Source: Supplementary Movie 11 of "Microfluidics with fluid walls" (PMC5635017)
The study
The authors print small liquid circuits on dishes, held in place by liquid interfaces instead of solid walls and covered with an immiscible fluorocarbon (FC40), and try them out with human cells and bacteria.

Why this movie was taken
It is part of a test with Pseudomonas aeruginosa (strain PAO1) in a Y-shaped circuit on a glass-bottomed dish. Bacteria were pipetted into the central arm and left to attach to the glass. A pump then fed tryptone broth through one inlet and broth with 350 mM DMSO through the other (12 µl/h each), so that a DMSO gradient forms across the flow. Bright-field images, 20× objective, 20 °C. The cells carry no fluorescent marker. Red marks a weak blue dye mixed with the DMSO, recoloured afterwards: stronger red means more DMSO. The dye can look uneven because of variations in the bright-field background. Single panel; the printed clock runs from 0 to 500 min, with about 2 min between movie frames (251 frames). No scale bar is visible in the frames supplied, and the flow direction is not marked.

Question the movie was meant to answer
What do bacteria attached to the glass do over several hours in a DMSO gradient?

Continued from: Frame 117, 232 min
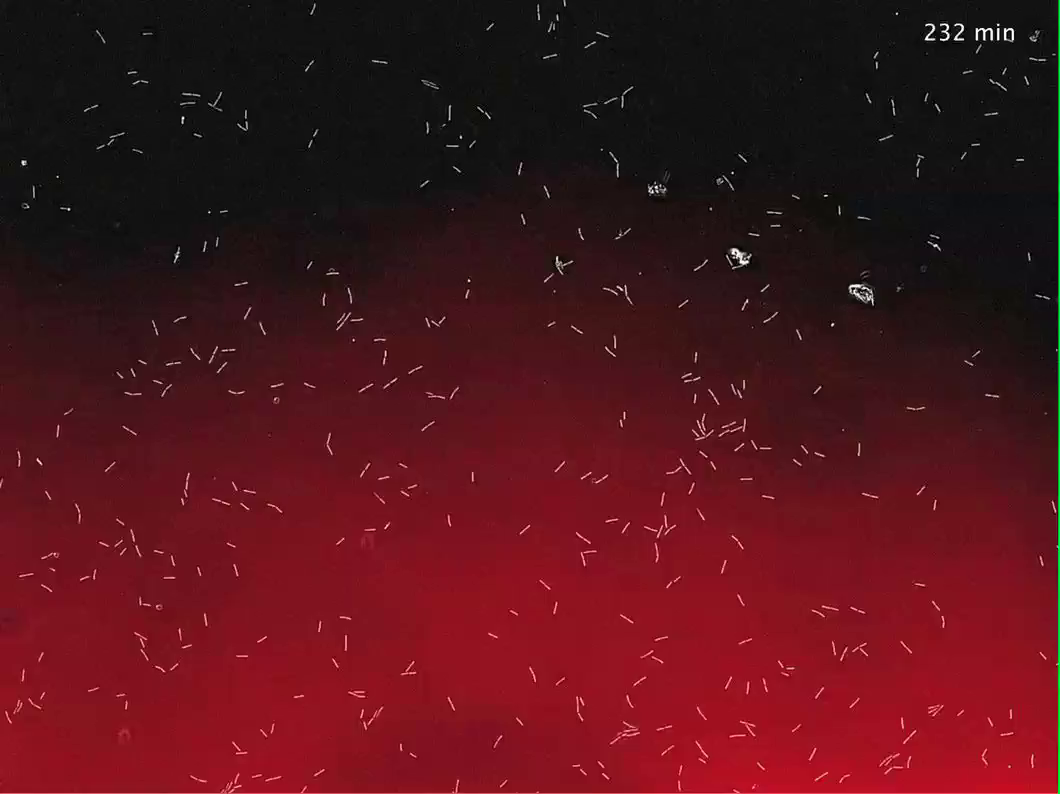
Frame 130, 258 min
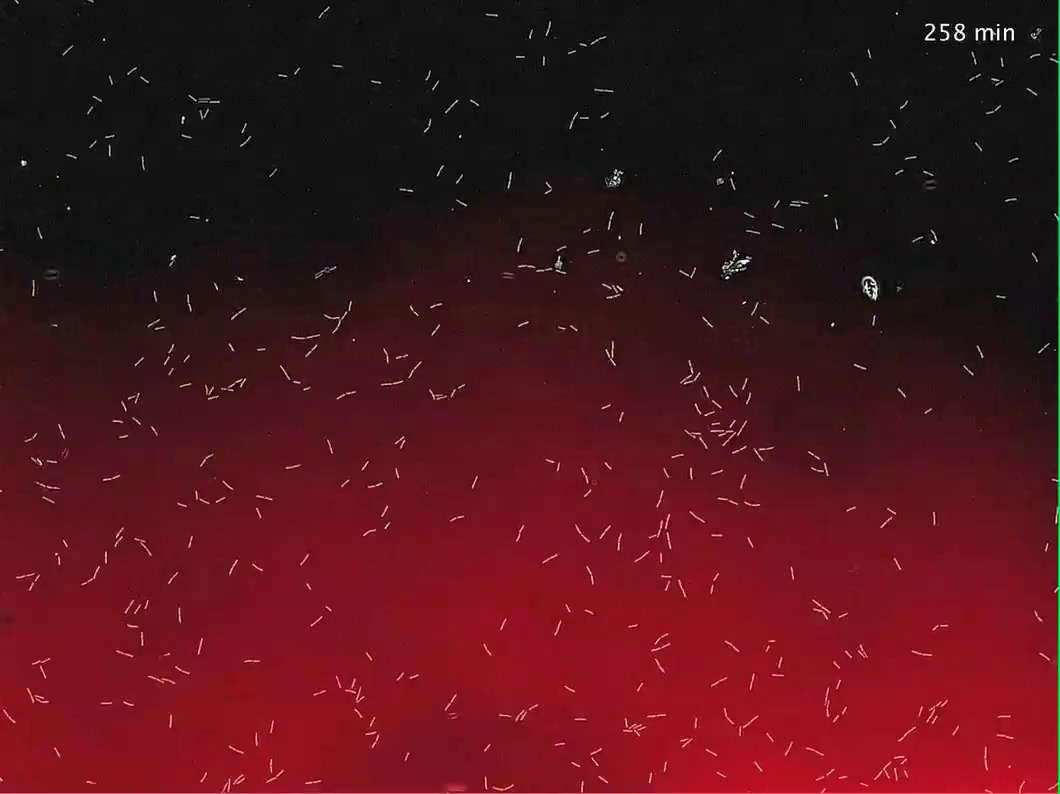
The attached *P. aeruginosa* keep crawling up the DMSO gradient while aggregates brought in by flow lodge among them. From 232 to 258 min nearly half of the followed cells move more than a cell length, and about four in five of these go toward stronger DMSO. The lean along the gradient is stronger than any lean along the streams, and stationary dots do not shift, so a twitching bias explains it better than flow.

At least one aggregate probably contains bacteria. The clump in the low-to-moderate DMSO region, compact at 232 min, has opened by 236 min into a flatter patch of short, rod-like pieces that then hardly changes. A cohesive mass of cells settling and spreading could look like this; division could not act so fast. The clump nearest low DMSO shifts about three cell lengths by 234 min, probably pushed by flow before it catches on a rod, then stays and looks more granular; the rod slides past it and leaves on the higher-DMSO side. The third keeps a rounded outline and may be debris.

The open mid-gradient patch rearranges internally but neither disperses nor packs tight, and a V-shaped pair nearby stays together for all 26 min, so separation does not always lead to dispersal. Several blurred cells above the glass at 258 min show that a pool able to land remains.

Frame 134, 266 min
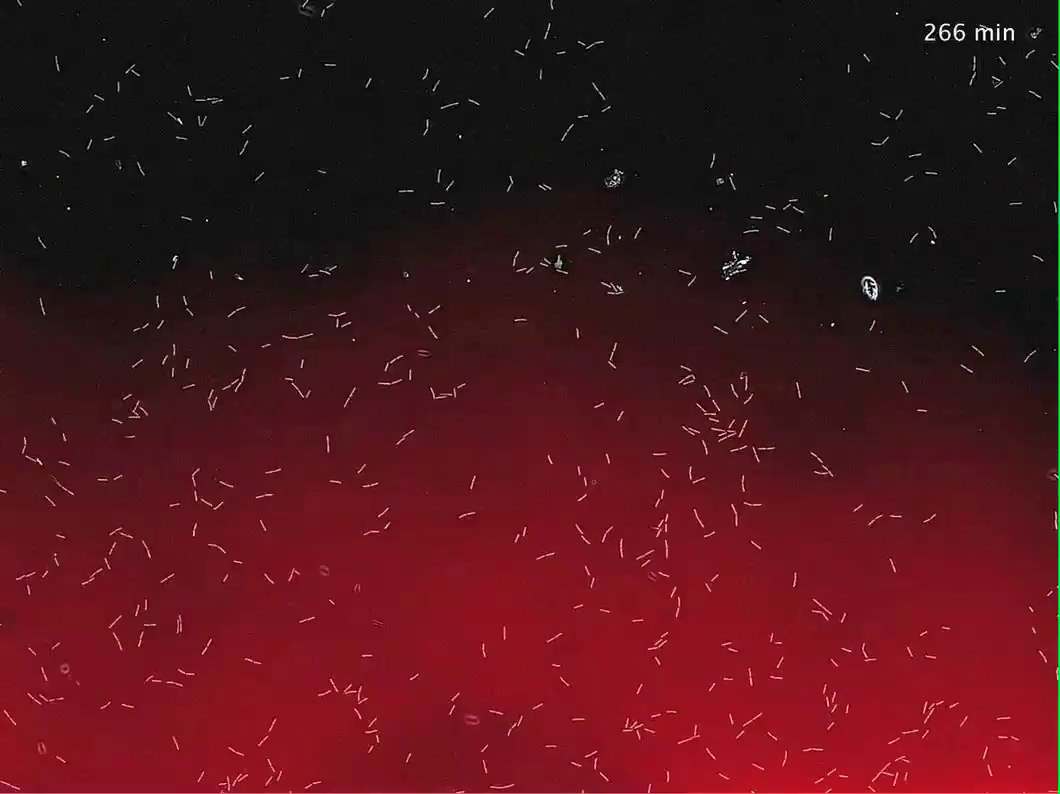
Recruitment from the liquid and daughter separation are both still adding cells on the higher-DMSO side. One long, slightly bent rod is absent at 260 min, present by 262 and then stays, probably a cell near division landing whole. Nearby, two rods meeting at an angle at 258 min are clearly apart by 260 and remain so, fitting rapid release of daughters followed by little further crawling.

Twitching also brings cells together. Toward moderate DMSO, several separate rods pivot and step until some lie nearly end to end in a curved row by 264 min, while another loose group draws into a touching, crossed cluster by 266. Groups therefore need not consist only of daughters that failed to disperse; chance encounters and perhaps surface adhesion probably contribute.

The lodged clumps barely change, so they now seem firmly anchored. Several blurred cells at 266 min lie over strong DMSO, but one frame cannot show attraction. Attached cells do show it: only about one in nine moves more than a cell length in these eight minutes, but roughly three-quarters of those go toward stronger DMSO.

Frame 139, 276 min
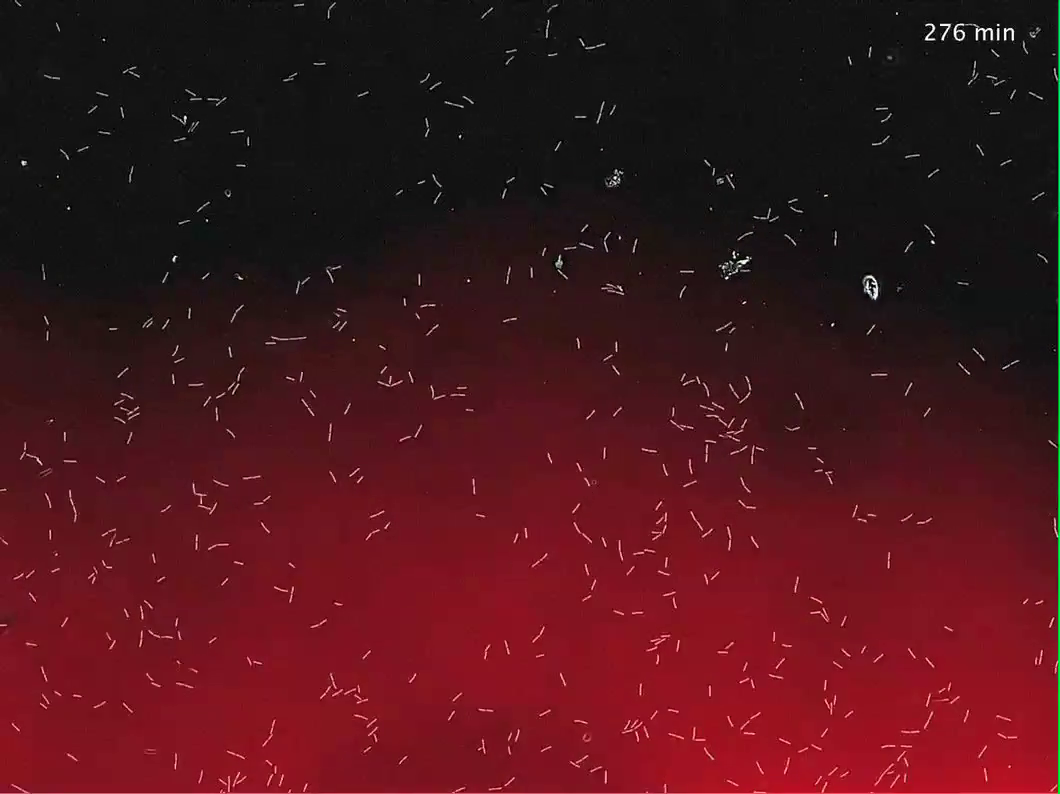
Twitching in the attached *P. aeruginosa* is making and breaking local contacts at the same time. In moderate-to-strong DMSO, four rods strung in a loose row draw together over ten minutes: two meet in a V by 274 min, and the other two close most of the gap between them. Nearby, a touching cluster of three comes apart into separate short rods by 272 min, with little further travel. Pili pulling in different directions could produce both outcomes, which may be why the open patch keeps rearranging without packing tight.

Landing continues beside that patch: a rod absent at 268 min is present at 270, then swings from across the gradient to nearly along the flow boundary and stays. A low-DMSO newcomer at 268 is gone by 270.

Blurred cells now appear over low as well as strong DMSO, so their earlier grouping over strong DMSO was probably chance. The lodged clumps hold. Among attached cells the slow crawl up the gradient goes on: of about 40 that move more than a cell length in these ten minutes, nearly four in five go toward stronger DMSO, even while local contacts form and break in every direction.

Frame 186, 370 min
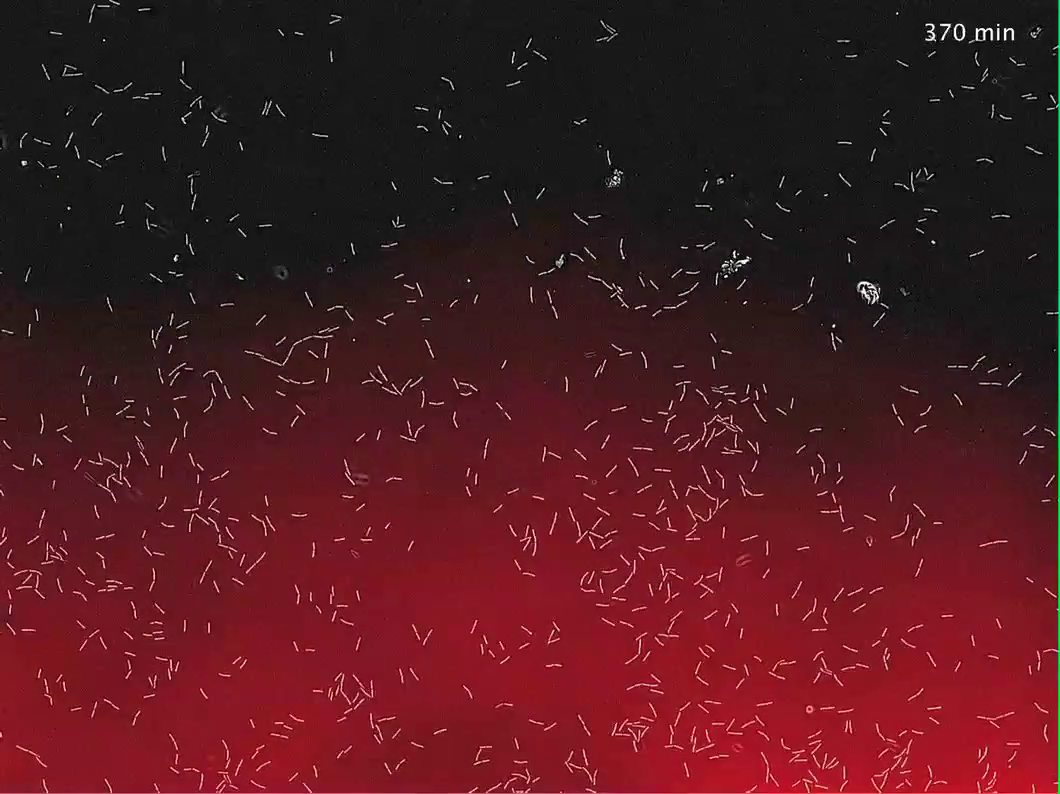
The attached *P. aeruginosa* have become much more crowded: about 480 cells at 276 min are about 835 now, so division plus landing well exceeds loss. Moderate and strong DMSO each gain more than four-fifths, while the low-DMSO third gains only about a third, so the widening gap is not growth in equal proportion everywhere. Cells crawling up the gradient out of low DMSO, slower net growth there, or both would produce it.

Crawling is also changing. Only about one followed cell in six now moves more than a cell length in 18 min, half the earlier share. In low DMSO four in five of these still head toward stronger DMSO; in strong DMSO the lean has nearly gone. Crowding, or a DMSO level too high or too flat to read, could weaken it there.

Near the low-to-moderate boundary, rods now form a bent, branching chain where a near-aligned pair lay at 276 min. It may descend from that pair, with daughters staying end to end. The chain bends but holds from 344 to 370 min. Close by, rods that line up by 360 min have come apart by 370, so cohesion varies locally.

The mid-gradient patch has thickened and is crossed and crowded in places, so local gain may be starting to outpace twitching dispersal. Blurred cells above the glass show that recruitment remains possible.

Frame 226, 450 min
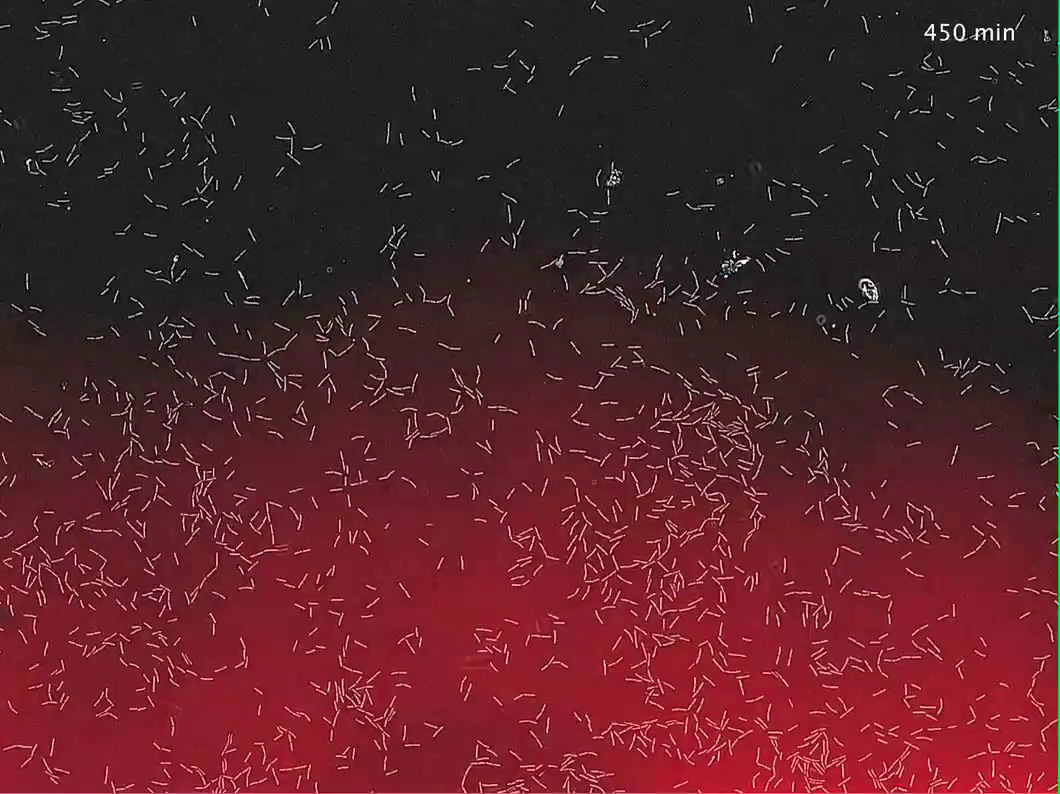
Attached *P. aeruginosa* are now multiplying across the whole field: about 835 cells at 370 min have become about 1,450, with low, moderate and strong DMSO each rising by roughly two-thirds to four-fifths. The new cells mainly thicken groups that already existed. The mid-gradient patch is more crowded, with some rods side by side, while a thinly settled area in stronger DMSO stays sparse. That pattern suggests daughters remaining near their parents, with some landing.

Directed crawling now matters less, because only about one followed cell in eleven moves more than a cell length in 18 min. In low DMSO about three-quarters of these still go toward stronger DMSO, but in strong DMSO most of the few that move go the other way. Pushing out of crowded ground or a changed chemical cue could explain that; the sample is small.

Twitching still limits packing. The branching chain near the dye boundary breaks in the middle by about 380 min; its pieces and neighbouring rows then rearrange into a new branched figure by 440 that lasts to 450. A curved row nearby persists. In low DMSO, a small fan of rods draws together by 440 min, then reopens into a branched cluster.

The patch remains a single open layer, so no compact microcolony has formed. The opened clump hardly changes, but the rounded one turns and shifts by less than a cell length near 390 min with rods lying against it, so attached cells may be tugging it.

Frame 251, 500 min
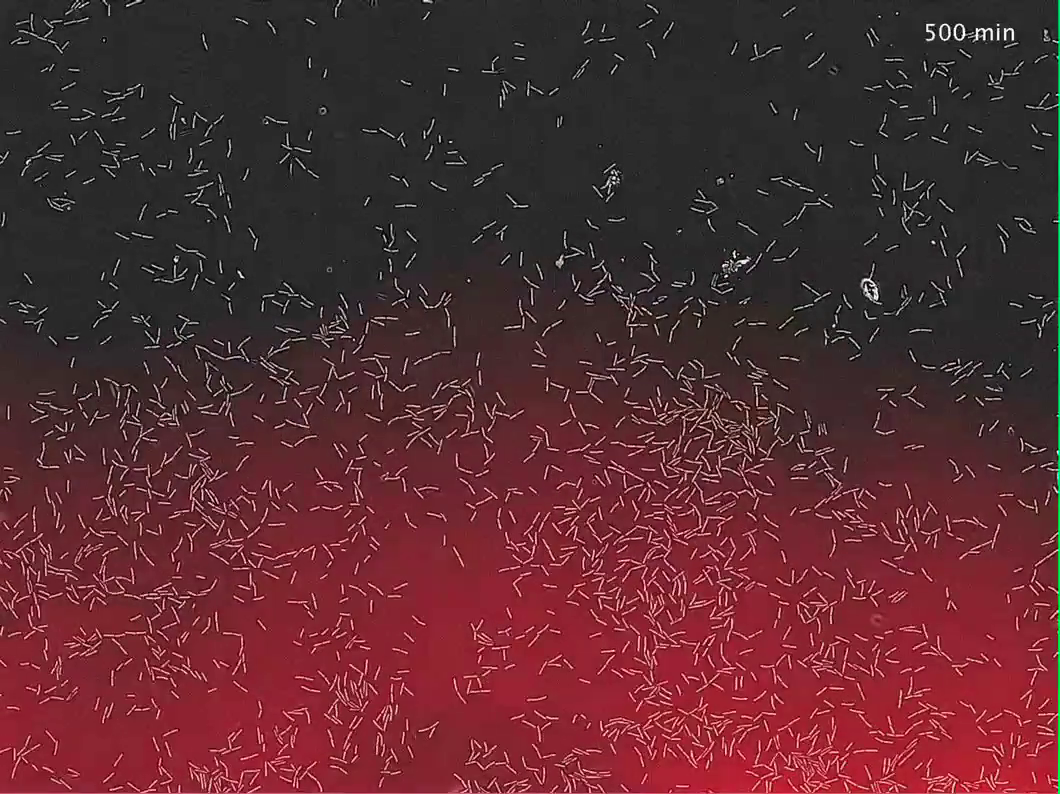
Division and local spreading remain the main drivers of colonisation as the attached *P. aeruginosa* become denser in low, moderate and strong DMSO, rising from about 1,450 to 2,050 cells in 50 min. Mid-gradient cells now form a nearly continuous open band, with the old patch crossed and crowded, while the thinly settled area in stronger DMSO and a gap in low DMSO are still sparse. Daughters staying near their parents explain this patchy filling.

Contacts still form and break. At the dye boundary, a few loosely arranged rods become a tight, partly side-by-side cluster by about 480 min and stay together, whereas a long row just inside the dye breaks into separate, turned rods by 494–496. In low DMSO, several rods rearrange into a star. Pili probably drive these moves, with growing neighbours also pushing where cells touch.

By the end, *P. aeruginosa* forms a crowded but mostly single-layer community, not tall microcolonies. Only about one followed cell in twelve still moves more than a cell length in 18 min. In low DMSO, where there is room, four in five of these still head toward stronger DMSO; in strong DMSO no such lean remains. The bias therefore persists, but growth in place now sets most of the density.

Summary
*Pseudomonas aeruginosa* colonises the glass through division, pilus-like crawling and exchange with the liquid, and its crawling leans up the DMSO gradient. From other work, type IV pili power twitching, and the Pil-Chp system lets twitching cells bias their motion toward DMSO [PMC12632253].

From 0 to 26 min, sparse rods pivot, stand up, lie flat, land and leave, while daughter pairs separate. Attached cells number about 150 at 0 min, 245 at 118, 375 at 228, 480 at 276 and 2,050 at 500. Loose groups form by 182 min, and near 220–232 min flow brings in clumps; one opens into rod-like pieces and probably contains bacteria.

After 276 min growth mostly thickens existing groups into a crowded but open, apparently single layer. Twitching keeps making and breaking contacts, limiting packing, while the share of cells crawling far falls about fourfold.

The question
Attached cells twitch, divide and recruit others for eight hours, and they move toward DMSO. Up to 276 min, nearly four in five cells that move more than a cell length within 18 min go toward stronger DMSO, in low, moderate and strong DMSO alike. Stationary dots do not shift, so the stage is not drifting. The average creep reaches only about one cell length per hour, because many cells barely move and some go the other way.

The higher-DMSO half holds 52% of cells at 0 min, 60% at 276 and 70% at 500. Biased crawling contributes, but unequal growth, landing and detachment are not separated. The movie has no uniform-DMSO control and does not mark the flow, so DMSO as the cause rests on the direction and on other work.

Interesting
1. Growth speeds up: the population doubles in about three hours at first and in about 100 min near the end. Rods also lengthen slightly over the first two hours, which fits cells leaving a lag; better retention of daughters is another possibility. The acceleration is clear, the cause is not. Lineage tracking, scoring every division, landing and departure, would separate them.

2. The bias fades with place and time. After 370 min, cells in low DMSO still crawl mostly toward DMSO, but in strong DMSO about two-thirds of the few movers go the other way. Crowding, a flattened gradient or an altered cue could do this; the dye edge also retreats toward high DMSO. Confidence is moderate, because few cells move there. Test with swapped inlets, uniform doses, low cell density, and *pilA* or Pil-Chp mutants.

3. A rounded clump lodged since about 228 min turns and shifts by less than a cell length near 330 and 390 min, each time with rods against it. Attached cells may pull it, or flow may nudge it. The movement is clear; the cause is a guess. Test with flow pulses, inert beads and pilus mutants.

